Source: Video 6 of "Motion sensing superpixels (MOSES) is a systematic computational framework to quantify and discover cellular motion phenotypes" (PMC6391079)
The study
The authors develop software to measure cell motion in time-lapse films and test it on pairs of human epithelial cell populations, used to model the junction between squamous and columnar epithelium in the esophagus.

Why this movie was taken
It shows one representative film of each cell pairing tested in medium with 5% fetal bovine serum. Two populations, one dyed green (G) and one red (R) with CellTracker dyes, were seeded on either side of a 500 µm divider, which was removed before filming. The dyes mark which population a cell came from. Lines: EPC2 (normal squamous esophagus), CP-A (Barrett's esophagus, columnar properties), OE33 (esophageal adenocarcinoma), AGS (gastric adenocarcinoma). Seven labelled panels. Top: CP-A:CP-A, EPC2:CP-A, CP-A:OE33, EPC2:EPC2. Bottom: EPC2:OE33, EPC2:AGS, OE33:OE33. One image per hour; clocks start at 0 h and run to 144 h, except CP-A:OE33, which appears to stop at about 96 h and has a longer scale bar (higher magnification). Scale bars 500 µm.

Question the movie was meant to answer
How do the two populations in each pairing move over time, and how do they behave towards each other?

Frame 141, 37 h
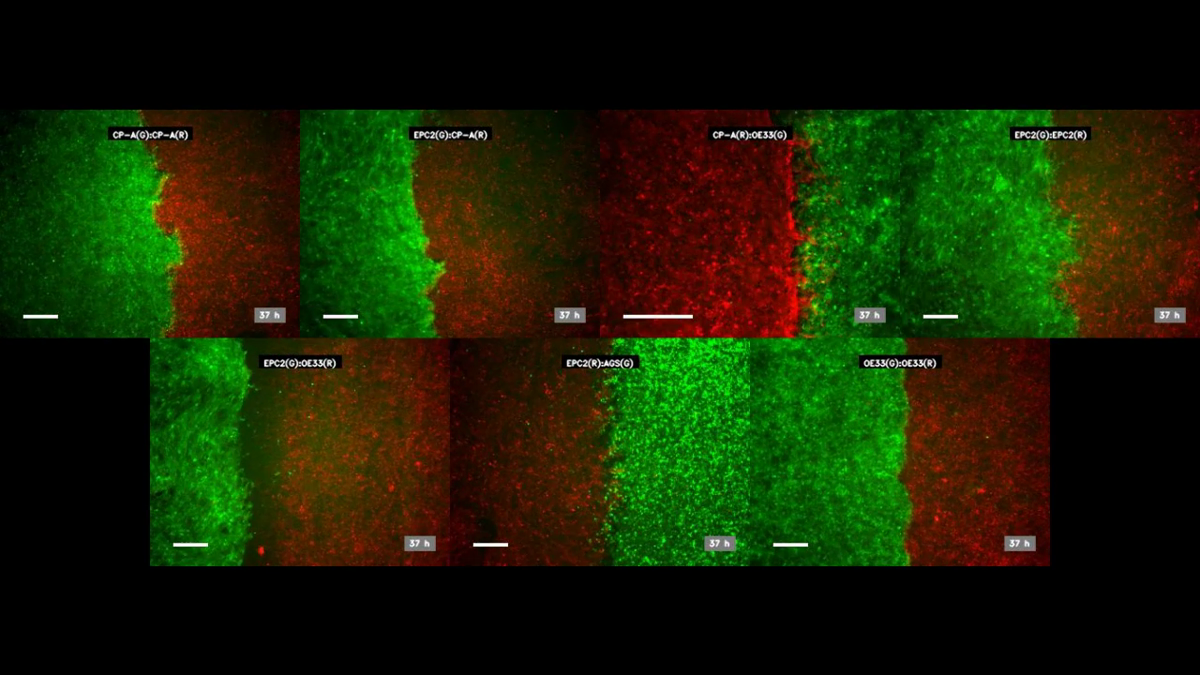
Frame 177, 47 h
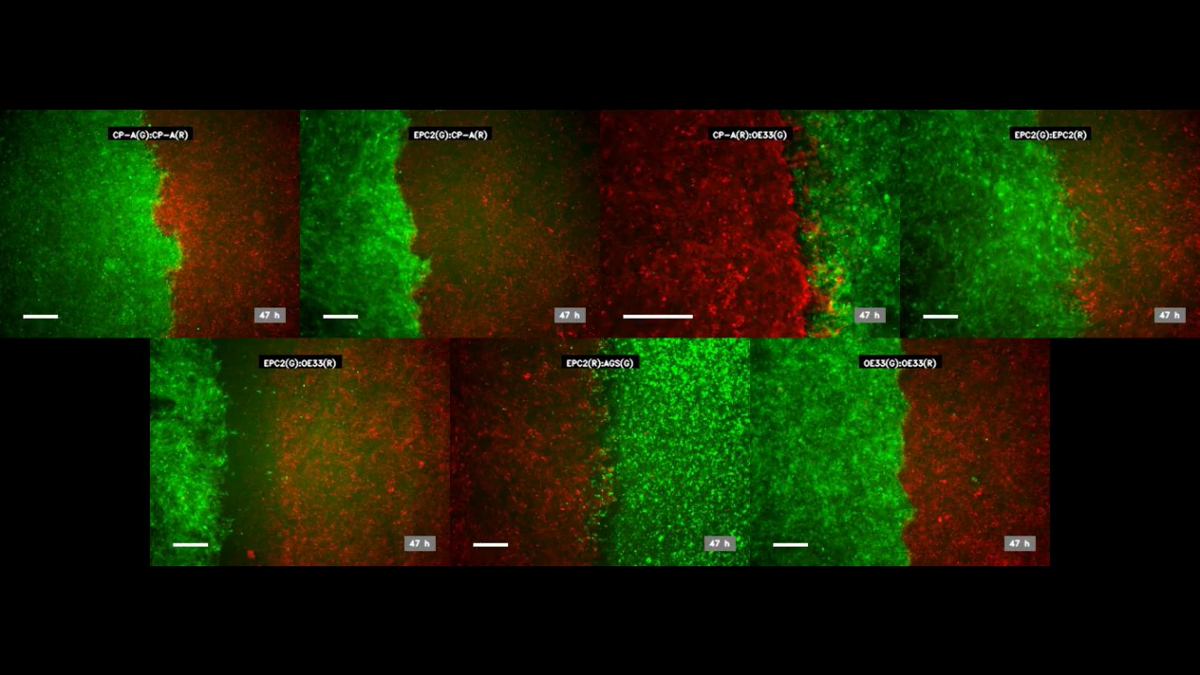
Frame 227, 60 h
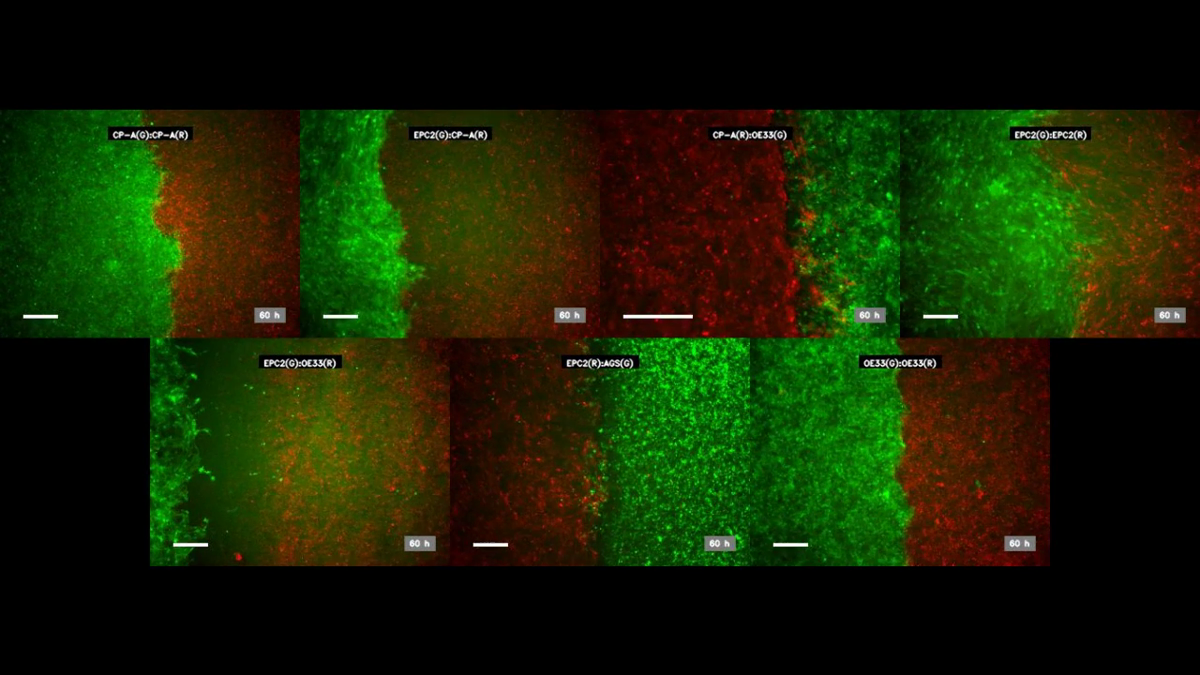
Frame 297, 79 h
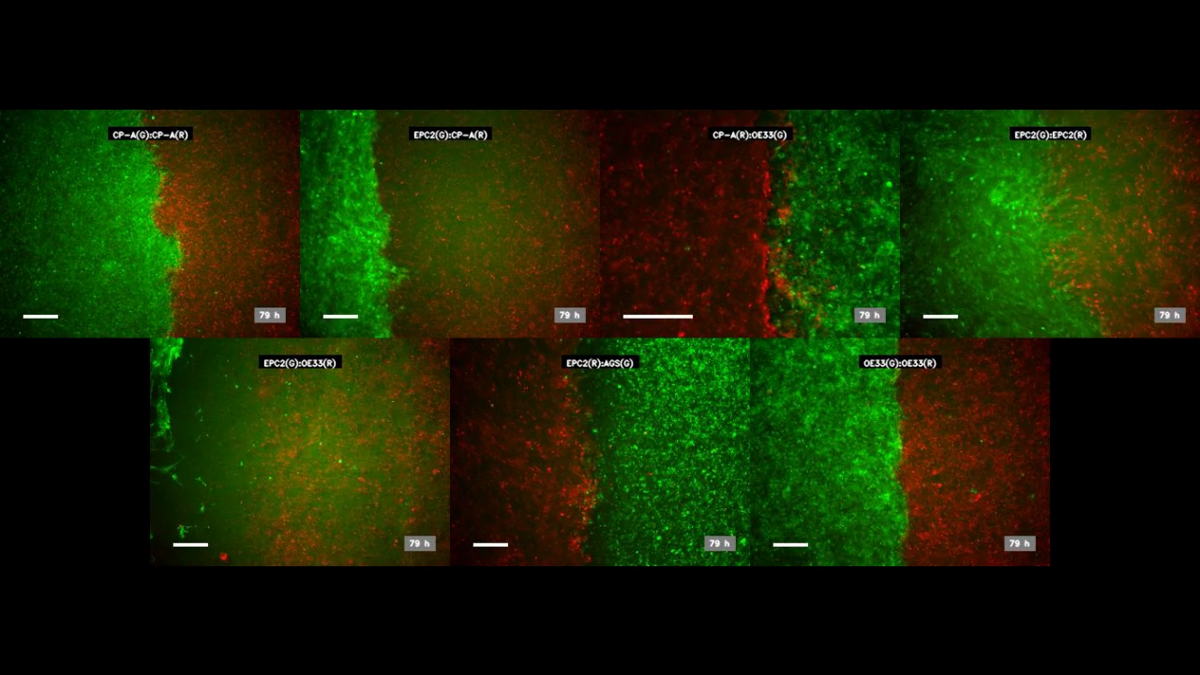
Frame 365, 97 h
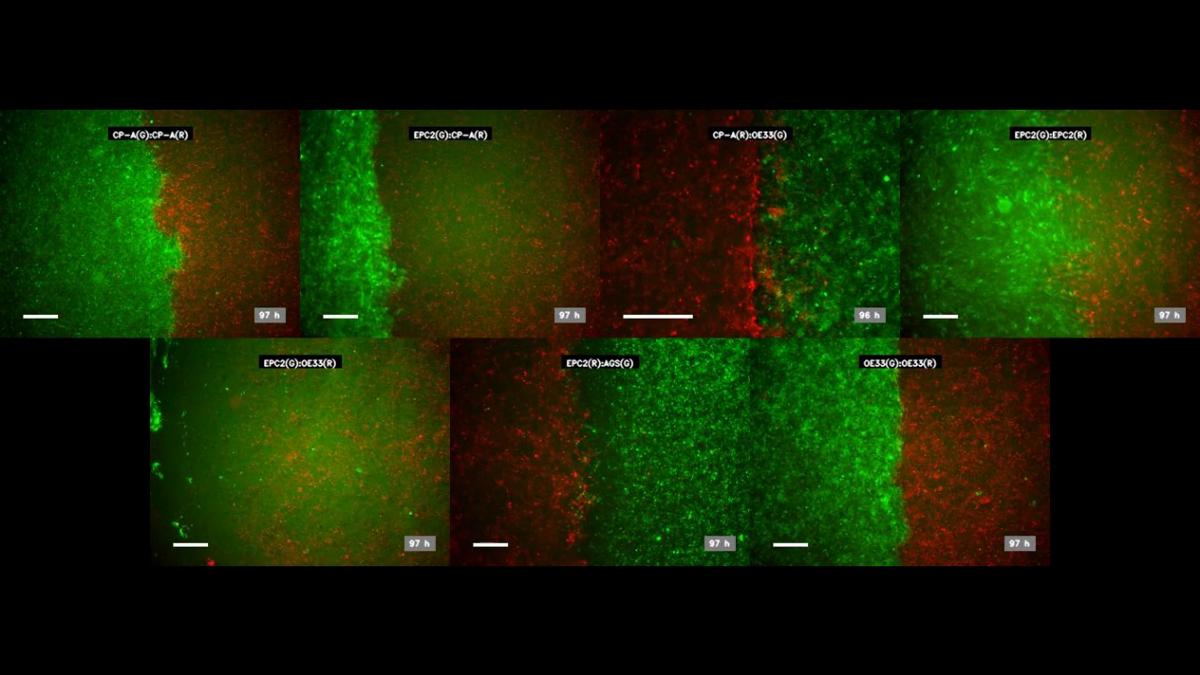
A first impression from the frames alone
CP-A invades OE33, then the whole sheet withdraws before OE33 advances, leaving CP-A cells stranded. Seen: CP-A gains ground and sends strands between OE33 cells until about 47 h. Its edge and interior then move back together from about 50 h, while OE33 is nearly still, and OE33 follows later at about half the speed. The margin changes from lobed to nearly straight, CP-A dye concentrates along it, and CP-A-dyed cells stay beyond it. Inference: the order argues against a simple cancer push and suggests recoil or contraction of CP-A, perhaps with a tensioned boundary forming after invasion. Delayed repulsion after heterotypic contact, or a pull from outside the view, would also fit. This pairing has sparse OE33 and a smaller field, so density could explain the early invasion.

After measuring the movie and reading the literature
Barrett's cell sheet advances, turns, then backs away
In the one film of this pairing, a sheet of Barrett's esophagus cells advances about 0.7 mm and pushes into cancer cells, swings round and backs off by about 0.3 mm, with nearby cancer cells following about nine hours later; Barrett's sheets facing other cells reversed too, but there the border did not visibly retreat.

What could not be tested comes first. Only 1 CP-A:OE33 film is available, no call remains to trace the control borders, and no experiment here probes force. The cause is inference.

The event itself is real. The Barrett's sheet crosses the gap, sends strands into OE33 until about 45 h, then backs away, leaving red-dyed material among OE33. Interior velocity falls from +31 um/h at 12 h through zero near 44 h to -12 um/h at 54-57 h. It advances 741 um and gives back 283 um by 75 h. Flow recovers imposed shifts exactly, and OE33 is nearly still vertically while CP-A moves up at 20 um/h, which excludes stage drift.

The order also holds. OE33 beside the margin follows CP-A by 9 h at about half speed, and OE33 further off does not advance. A cancer push is therefore unlikely. Red-dyed pixels past the margin move at about OE33's speed.

Two findings change the reading. First, this is a turn, not a spring-back. The heading rotates from right through up to left over about 40 h, with speed still 20 um/h at the x reversal. Secondly, interior reversal is general to CP-A: 4 of 4 CP-A sheets in 3 panels reverse, including both in CP-A:CP-A and the one facing EPC2, which also turns sideways. I favour a collective swing after closure, with OE33 entering the vacated ground, at about 55%.

Several results speak against me. Clear border retreat appears in 1 of 3 CP-A pairings, the one with OE33; the other two borders look nearly still by eye. Here deceleration comes first at the OE33 margin, by about 3 h with overlapping intervals, although peak withdrawal comes first at the rear. EPC2 also reverses after meeting OE33. The controls differ in experiment, magnification, dye dose and divider. Delayed repulsion therefore stays at about 25%. Straightening is mixed, and dye build-up along the margin was not confirmed numerically.

The paper reports fingers and intermixing, not the retreat, in the passages and figures I opened. Its pooled RMSD curves for this pairing peak and decline, which fits replicates behaving alike but does not separate the sheets. Several figures remain unopened. The nearest paper opened shows MCF10A reversing from MCF7 within 8 h, boundary-inward. New here is a slower, turning version in Barrett's cells after infiltration, of modest interest until matched, whole-well replicates exist.

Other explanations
1. Delayed repulsion by OE33, alone or added to a generic swing, about 25%. For: margin crosses zero about 3 h before the rear; border retreat only in this CP-A pairing; EPC2 reverses after OE33 contact; MCF10A reverses from MCF7 boundary-inward. Against: about 20 h after contact (gap closes at roughly 19-23 h), sideways turn, fastest withdrawal first in the rear, 3 of 3 CP-A sheets not facing OE33 also reverse. Needed: matched CP-A with a free edge or inert barrier; not run.
2. Recoil or myosin contraction of CP-A along its advance axis, about 12%. For: near-synchrony across the sheet. Against: speed is 20 um/h at the turn; fitted x-strain +0.07 over 42-80 h is stretch, not shortening, though growth and strain outside the view confound it. Needed: ablation, myosin inhibition; not run.
3. Push by OE33, about 3%. Against: OE33 lags 9 h, is slower, and its far field does not advance.
4. Drift, fading or splice, about 2%. Against: OE33 nearly still while CP-A moves 20 um/h upward; images change every hour to 96 h; flow and margin agree.
5. A tensioned boundary: untested; dye along a margin can be crowding or overlap, and my ridge measure did not confirm it.

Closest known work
PMC9276766 (Heinrich 2022, passages opened) is nearest: MCF10A reverses away from slower MCF7 within 8 h of collision, starting at the boundary and moving inward, and is displaced. Same: the faster sheet reverses and the slower gains ground. Differs and left as new: about 20 h delay, coherent sideways turn, prior infiltration, a 9 h lag in the cancer sheet, and reversals of CP-A opposite other partners. It cites Ras-competition and deformation-wave papers, not opened.
PMC13404738 (passages opened): tissue-scale extension-contraction in millimetre gap closure; no reversal in what I read.
PMC9943890 (passages opened): collective rotation in free T84 colonies; no collision.
PMC7075903 and PMC4109844 (search abstracts only): swirl-like correlations and coordination waves.
PMC6697349 (sustained oscillations; reference): unavailable, a lead only.
PMC6391079: source, see above.

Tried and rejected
The first seven-panel flow run gave no output; rerun on four panels. EPC2:AGS was not measured; OE33:OE33 was measured in Video 1 only.
The second margin detector followed strands, so its edge and ridge values are not used for timing; its ridge result is reported as not confirming.
Curl fits change sign and show no single vortex centre in view.
The green zero-crossing bootstrap beyond x=240 was meaningless because velocity hovers near zero; lag correlation used instead.
My first draft said OE33 is not needed for the reversal without separating interior motion from border retreat; narrowed here.
Borders in the control panels were not traced and red-dyed cells beyond the margin were not tracked one by one; no calls remain.
Searches found no report of this case.

